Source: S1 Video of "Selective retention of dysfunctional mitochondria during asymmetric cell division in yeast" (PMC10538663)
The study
The authors expose Saccharomyces cerevisiae to oxidative stress, either from added hydrogen peroxide or from an enzyme that makes it inside mitochondria, and examine how mitochondria look, move and pass from the mother cell to the bud that grows from it.

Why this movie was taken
It is the control without hydrogen peroxide, the partner of a movie of cells treated with 0.5 mM hydrogen peroxide. Wild-type cells express mtGFP, a fluorescent protein targeted to mitochondria, so the fluorescence signal reports mitochondria. Live cells were held on a coated slide at 30°C. Z stacks (0.5 µm steps) were taken every 60 s for 30 min and deconvolved; playback is 2 time points per second, so each appears as several identical video frames. Transmitted-light (DIC) images, showing cell outlines, were taken at the beginning and end; the first and last frames are of this kind. Single panel; no printed clock or scale bar is visible in those two frames.

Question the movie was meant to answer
What shape do mitochondria have in unstressed cells, and do their shape and position change over 30 min?

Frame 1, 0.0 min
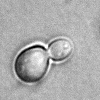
A budding yeast mother is well into building a daughter: the bud is already about two-thirds as long as she is and still joined to her at a narrow neck. This places the pair past bud emergence, probably in G2 or mitosis, though the nucleus cannot be identified and DIC cannot show whether the neck is still open. Both cells have smooth, intact outlines, with no sign of shrinkage or lysis. The broad smooth area in the mother is probably her vacuole, and the refractile granules near the bud tip may be lipid droplets or small vacuoles.

A yeast cell cannot make mitochondria from scratch, so the bud must inherit them through the neck. From other work, mitochondria form branched tubules under the cell cortex, kept in shape by balanced fusion (Fzo1, Mgm1) and fission (Dnm1). The motor Myo2 pulls some along actin cables into the bud, where Mmr1 helps hold them at the tip, while Num1 anchors others to the mother's cortex.

Peroxide can upset this balance and fragment the network. This untreated cell sets the baseline for mitochondrial shape and movement over 30 min. The mitochondria themselves are not yet visible; mtGFP will reveal them next.

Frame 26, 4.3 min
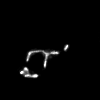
The mother is sharing her mitochondria with the bud while keeping some at her far end. mtGFP shows a long, branched tubule arching through the mother to a junction beside the neck. One branch runs back along her bud-facing side and another reaches through the neck into the bud, thinning and dimming where it crosses. This continuity suggests that the neck is still open, so cytokinesis is probably not complete. The pulling force is probably Myo2 on actin cables, though this first fluorescence view cannot show movement.

A short mitochondrion already lies near the bud tip, where Mmr1 would be expected to hold it. It looks detached from the tubule, but a dim link could be missed. At the mother's pole opposite the bud, thicker, partly joined mitochondria form a second group, the place where a retained population is expected. The largely empty centre fits mitochondria skirting the vacuole. Overall, the network is tubular rather than fragmented, as expected for unstressed cells with active fusion.

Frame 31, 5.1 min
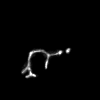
The mother has linked her two mitochondrial groups. The arched tubule, which ended short of the cluster at her far pole, now runs into it without a visible gap. The cluster itself has changed from thick, lumpy pieces into slimmer, forked tubules. Fusion through Fzo1 and Mgm1 is the likely cause, and yeast tubules are known to fuse and divide within minutes. Close contact, or a link previously too dim to see, remains possible because mtGFP marks the matrix without showing whether membranes have merged. If the link is real, the bud-directed branch is now continuous with the pool at the mother's far pole.

In the bud, that branch has advanced slightly toward the tip. Its shaft is thinner and ends in a bright bulb, as if pulled from its leading end, probably by Myo2. The separate bud mitochondrion looks shorter, perhaps because it has tilted, and lies closer to the branch without joining it. The neck junction and the mother's bud-facing branch have barely moved, so remodelling is local.

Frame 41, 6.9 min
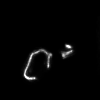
The bud now holds mitochondria with no visible connection to the mother. The bud-directed branch first extended until it met the bud's own mitochondrion, making a nearly unbroken strand from the mother's junction to near the bud tip. Within about a minute the thin stretch crossing the neck vanished, leaving a small knob at the junction and two bodies in the bud: a short bright one and a longer one with a thickened, neck-facing end. Dnm1-driven fission of a tubule under tension is the likely cause, with the cut ends recoiling, though a thread too thin to detect could remain. The break alone does not show that cytokinesis has begun. The end-to-end contact in the bud was probably brief or incompletely fused.

In the mother, the forks at her far pole have resolved into one smooth tubule, probably following the cortex. Its persistence strengthens the case that her two groups are truly joined. Unstressed mitochondria thus rearrange within minutes, yet stay tubular in the mother.

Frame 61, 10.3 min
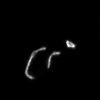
The mother has cut her network in two, and the smaller part now points at the bud. At the three-way junction near the neck, a new branch first pushed toward the bud, then shortened. Within the last minute the arched tubule separated from the junction and its free end drew back. The bud-facing tubule and the new branch remain as one bent mitochondrion, its leading end again extended into the neck and probably just inside the bud. Myo2 probably pulls that end, and tension may have favoured Dnm1-driven fission at the junction. Its rear end has barely shifted, so it may still be anchored, perhaps by the cortex. The long tubule still reaches the far pole, consistent with retention there.

In the bud, the two bodies moved quickly toward the tip and gathered into one compact cluster, as expected if Mmr1 tethers them. Its dark centre suggests a looped or folded tubule, though tightly packed separate pieces could look similar.

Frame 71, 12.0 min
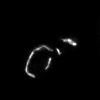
The mother first rejoins her divided network, then takes it apart at the same place. Within a minute, the long tubule grows or slides back to the bent mitochondrion and rebuilds a three-way junction, with a bulb-ended branch reaching through the neck. By the next minute all three arms are separate: the long tubule ends in a thin, dim tip, the bud-facing tubule has a free end, and a short piece lies where the branch tip had been. Repeated fusion and Dnm1-driven fission would explain this. Close contact without full fusion is also possible, so the earlier split may have been only a brief parting.

The short piece lies across the mother–bud axis, so it may be free to swing. It sits in the neck or just on its bud side, so the branch has probably shed its tip into the bud. The long tubule's far end has barely moved, supporting anchorage there.

In the bud, the cluster opens into small loops, then narrows into a lumpy strand trailing toward the neck. Its bright end stays near the tip, consistent with Mmr1 tethering.

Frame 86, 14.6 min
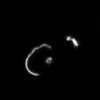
The neck is now clear of visible mitochondria, and the mother and bud remodel separate populations. The short piece, last seen in the neck or just inside the bud, vanishes within one time point, as the bud's strand becomes smoother. Its position favours joining that strand, perhaps carried by Myo2. However, the strand shows no matching gain in mtGFP light, so the piece could instead have slipped back and merged with a maternal tubule. The empty neck does not show that cytokinesis has begun.

The mother's long tubule buckles inward at its middle and returns to a smooth arc a minute later, while its ends barely move. This suggests cortical attachments near the ends and a free middle, perhaps pulled along actin or pushed by the vacuole. Its far end then extends slightly farther around the pole.

Her bud-facing tubule shortens into a thick rod, then appears as a small ring. It has probably curled, with the rod being the loop seen edge-on; whether its ends fused is unclear.

In the bud, the strand bends and pinches into a knob thinly linked to a thick, tip-proximal body, possibly early fission.

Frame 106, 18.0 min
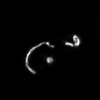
The bud is rearranging the mitochondria it has inherited, and none are seen arriving from the mother. The thin link seen earlier did not simply break: the knob and thicker body draw together into a compact clump, which then opens into a folded, branched form with a bulb-ended arm. By the end, a curved rod lies on the neck side, nearly or fully separate from a looped mitochondrion toward the tip. Dnm1-driven fission may have freed the rod, although a fine link could remain. The loop's position still fits Mmr1 tethering.

In the mother, the long tubule's far end pulls back slightly and stays there, while its neck-side end curls into a small loop, straightens and extends toward the neck, perhaps pulled by Myo2. Both ends are therefore mobile, so the earlier idea of attachments near them looks weaker; the steadier arc along the side away from the bud is a likelier anchorage site. Her small ring persists in place while changing outline, consistent with a tilting loop. It remains unclear whether its ends have fused.

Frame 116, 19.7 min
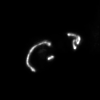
The bud quickly reverses the apparent separation of its mitochondria. Within a minute, the neck-side rod and tip-proximal loop give way to one three-armed form; by the end, a longer bulb-ended arm points back toward the neck and the other two arms lie folded side by side. Fusion through Fzo1 and Mgm1 could have rejoined them, or the earlier gap may have been only a dim link. Because the pieces rearranged between time points, the rod cannot be matched to a particular arm.

The mother's long tubule does not follow through on its reach toward the neck: that end curls inward, then straightens and draws back, suggesting only brief pulling or a loss of tension. Its outer arc barely moves, still consistent with anchorage there. Her small ring narrows in place into a short rod, brightest at both ends, as a loop turning edge-on would appear, strengthening the tilting-loop interpretation, although collapse remains possible. No transfer through the neck is visible.

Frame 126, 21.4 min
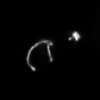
The mother brings her two mitochondria back together near the neck, restoring much of the three-way arrangement she had before. Her short rod first becomes a longer, thinner and dimmer tubule while the long tubule stays bright, as expected if folded or tilted material is spread out. It then lengthens further and swings about its end on the bud-facing side, bringing the other end to the long tubule. That steadier end may be tethered. The ring's ends were therefore probably never stably fused, and its narrowing was not collapse. Fzo1 and Mgm1 may have fused the tubules at the new contact, though mere touching is possible. The long tubule's neck-side end loops briefly and then reaches slightly bud-ward, while its outer arc again holds.

In the bud, the folded arms open into a bent strand, then gather within a minute into a compact clump near the tip, consistent with Mmr1 tethering. A small knob remains on the neck side, joined by a faint thread at most. No mitochondrion is seen crossing the neck.

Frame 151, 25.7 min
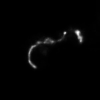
The mother resumes sending mitochondria into the bud, so the neck is still open and cytokinesis was not complete during the long spell when it looked empty. Her long tubule's neck-side end reaches toward the bud, then within about a minute extends through the neck as a thin, beaded strand, dim as if stretched. It meets the bud's mitochondrion one time point later. Myo2 probably pulls it along actin. Meanwhile her bud-facing tubule branches, shortens and disappears as a separate arm, probably drawn into the main tubule. This weakens the idea that its end was firmly tethered.

The contact is brief: by the end, the strand has withdrawn to a bright bulb inside the bud. The bulb could be recoiled strand or a fragment taken from the brighter bud mitochondrion. The strand is very faint at the neck, so it may already be cut from the mother.

Her tubule near the neck has become a thin mesh of loops, while the outer arc shifts slightly inward but remains, consistent with retention.

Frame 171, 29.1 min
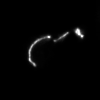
The mother cuts loose another length of mitochondrion while it is still passing through the neck. A narrow, faint gap at or just on her side of the neck lingers for several time points, so fission may have begun earlier or a fine thread may have remained. In the last interval the gap widens: her end draws back into a bright bulb, as if recoiling after Dnm1-driven fission. The freed piece straightens into a rod, its front in the bud and its rear still at the neck or slightly on the mother's side.

Before this, the bulb had disappeared as the strand filled out, favouring recoiled strand over a fragment taken from the bud mitochondrion. The strand then reaches, or nearly reaches, the tip-proximal mitochondrion for two time points running. Its course shifts from one end of that clump to the other, where the link is faint and spread out, before it parts without stable fusion. Myo2 probably supplies the pull, while the tip-proximal clump stays put, consistent with Mmr1 tethering.

In the mother, the mesh resolves into one smooth tubule and the outer arc persists, consistent with retention. Her unstressed mitochondria remain tubular despite constant remodelling.

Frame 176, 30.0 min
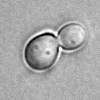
The mother and bud finish the 30 min intact and still joined, with smooth outlines and no shrinkage or lysis, so the remodelling took place in cells that look healthy. The daughter has grown and the mother has not: her outline is unchanged to within about 1%, while the bud is roughly one-sixth longer and wider, now about three-quarters of her length. The bud was therefore still expanding while it took in mitochondria.

The restored outlines place the last inheritance event. The rod's rear end lay at or just on the mother's side of the neck and its front end in the bud, so the break was probably inside the mother and the piece was still crossing. The neck was therefore open at the last fluorescence view. A faint curved edge spans the neck, but a similar one was already there at the start, so it is not evidence of a new septum.

The mother's long arc follows her cortex, and the clump sits near the bud tip, fitting retention and Mmr1 tethering. Mitochondria here changed position constantly yet remained largely tubular in the mother.

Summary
A yeast mother divides her mitochondria by keeping part of the network and sending lengths of tubule through the neck. From other work, Myo2 pulls, Num1 and Mmr1 anchor (PMC5766657), and fusion (Fzo1, Mgm1) and fission (Dnm1) reshape the tubules; none was imaged here.

Times below are the frame labels. The opening outline image is held on screen, so the first fluorescence view (4.3 min) is really about the start; the 30 views are 1 min apart (14.6 is about 12 min, 21.4 about 20 min and 29.1 about 29 min).

At 4.3 min a branched tubule reached into the bud. By 6.9 min it had visibly parted at the neck, leaving mitochondria in the bud. The mother's network then split (10.3 min), rejoined and separated again (12.0 min), probably shedding a short piece into the neck or bud, whose later fate is unclear. The neck then looked empty for about 13 min while the bud's mitochondria folded and clumped near its tip. The mother's two tubules met again at 21.4 min. A new strand entered the bud by 25.7 min, and its rod was still crossing at the last fluorescence view (29.1 min). One long tubule stayed along the mother's outer side. The mother kept her size, while the bud grew roughly one-sixth longer and wider.

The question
Unstressed mitochondria in this mother are long, smooth, sometimes branched tubules, and they stay largely tubular for 30 min (6.9, 14.6, 21.4 and 29.1 min). Their arrangement does change: tubules lengthen, curl, join, part and enter the bud within minutes, while the outer arc keeps roughly its place. The bud's mitochondria vary more, from strands to loops and compact clumps. The pair drifts during the recording by about 40% of the mother's length, so positions must be judged relative to the cells. The movie answers clearly for this pair but only partly for unstressed cells in general, because it shows one pair. In the partner peroxide movie, tubules break into short, rounded pieces within about 12 min and then nearly stop moving: the similarity between successive views rises from about 0.78 to 0.95, against 0.76 to 0.82 here. This supports reading the steady motion here as the unstressed state.

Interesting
1. The mother's tubules repeatedly met and parted near the neck (6.9–12.0 and 21.4 min). This could be a favoured site for fission and fusion, perhaps set by tension. In other work, most inheritance events likewise end with fission of a mitochondrial bridge at the neck (PMC10703421). Confidence is moderate for the location, low for true fusion. Image Dnm1 there, and photoactivate a matrix protein to test whether contents mix; matrix proteins equilibrate quickly after real fusion (PMC10783438).

2. Bud mitochondria often look brighter than the mother's (14.6 and 21.4 min), and the bud's share of the mtGFP light rises from about one-fifth to about two-fifths. Part of that rise comes while nothing is seen crossing the neck, so transfer alone may not explain it. Folding or packing could contribute, and greater mtGFP import or membrane potential is also possible. Confidence is high for the difference, low for its cause. Compare mtGFP with an outer-membrane marker and a potential-sensitive dye in 3D.

3. Transfer came in episodes: early, probably a short piece at 12.0 min, then from about 24 min after a long gap. Motor engagement, or the supply of free tubule ends, may limit it. Confidence is moderate in this pair, low in general. Track many pairs with Myo2, actin and a septin marker, and test *myo2* mutants that bind mitochondria poorly.

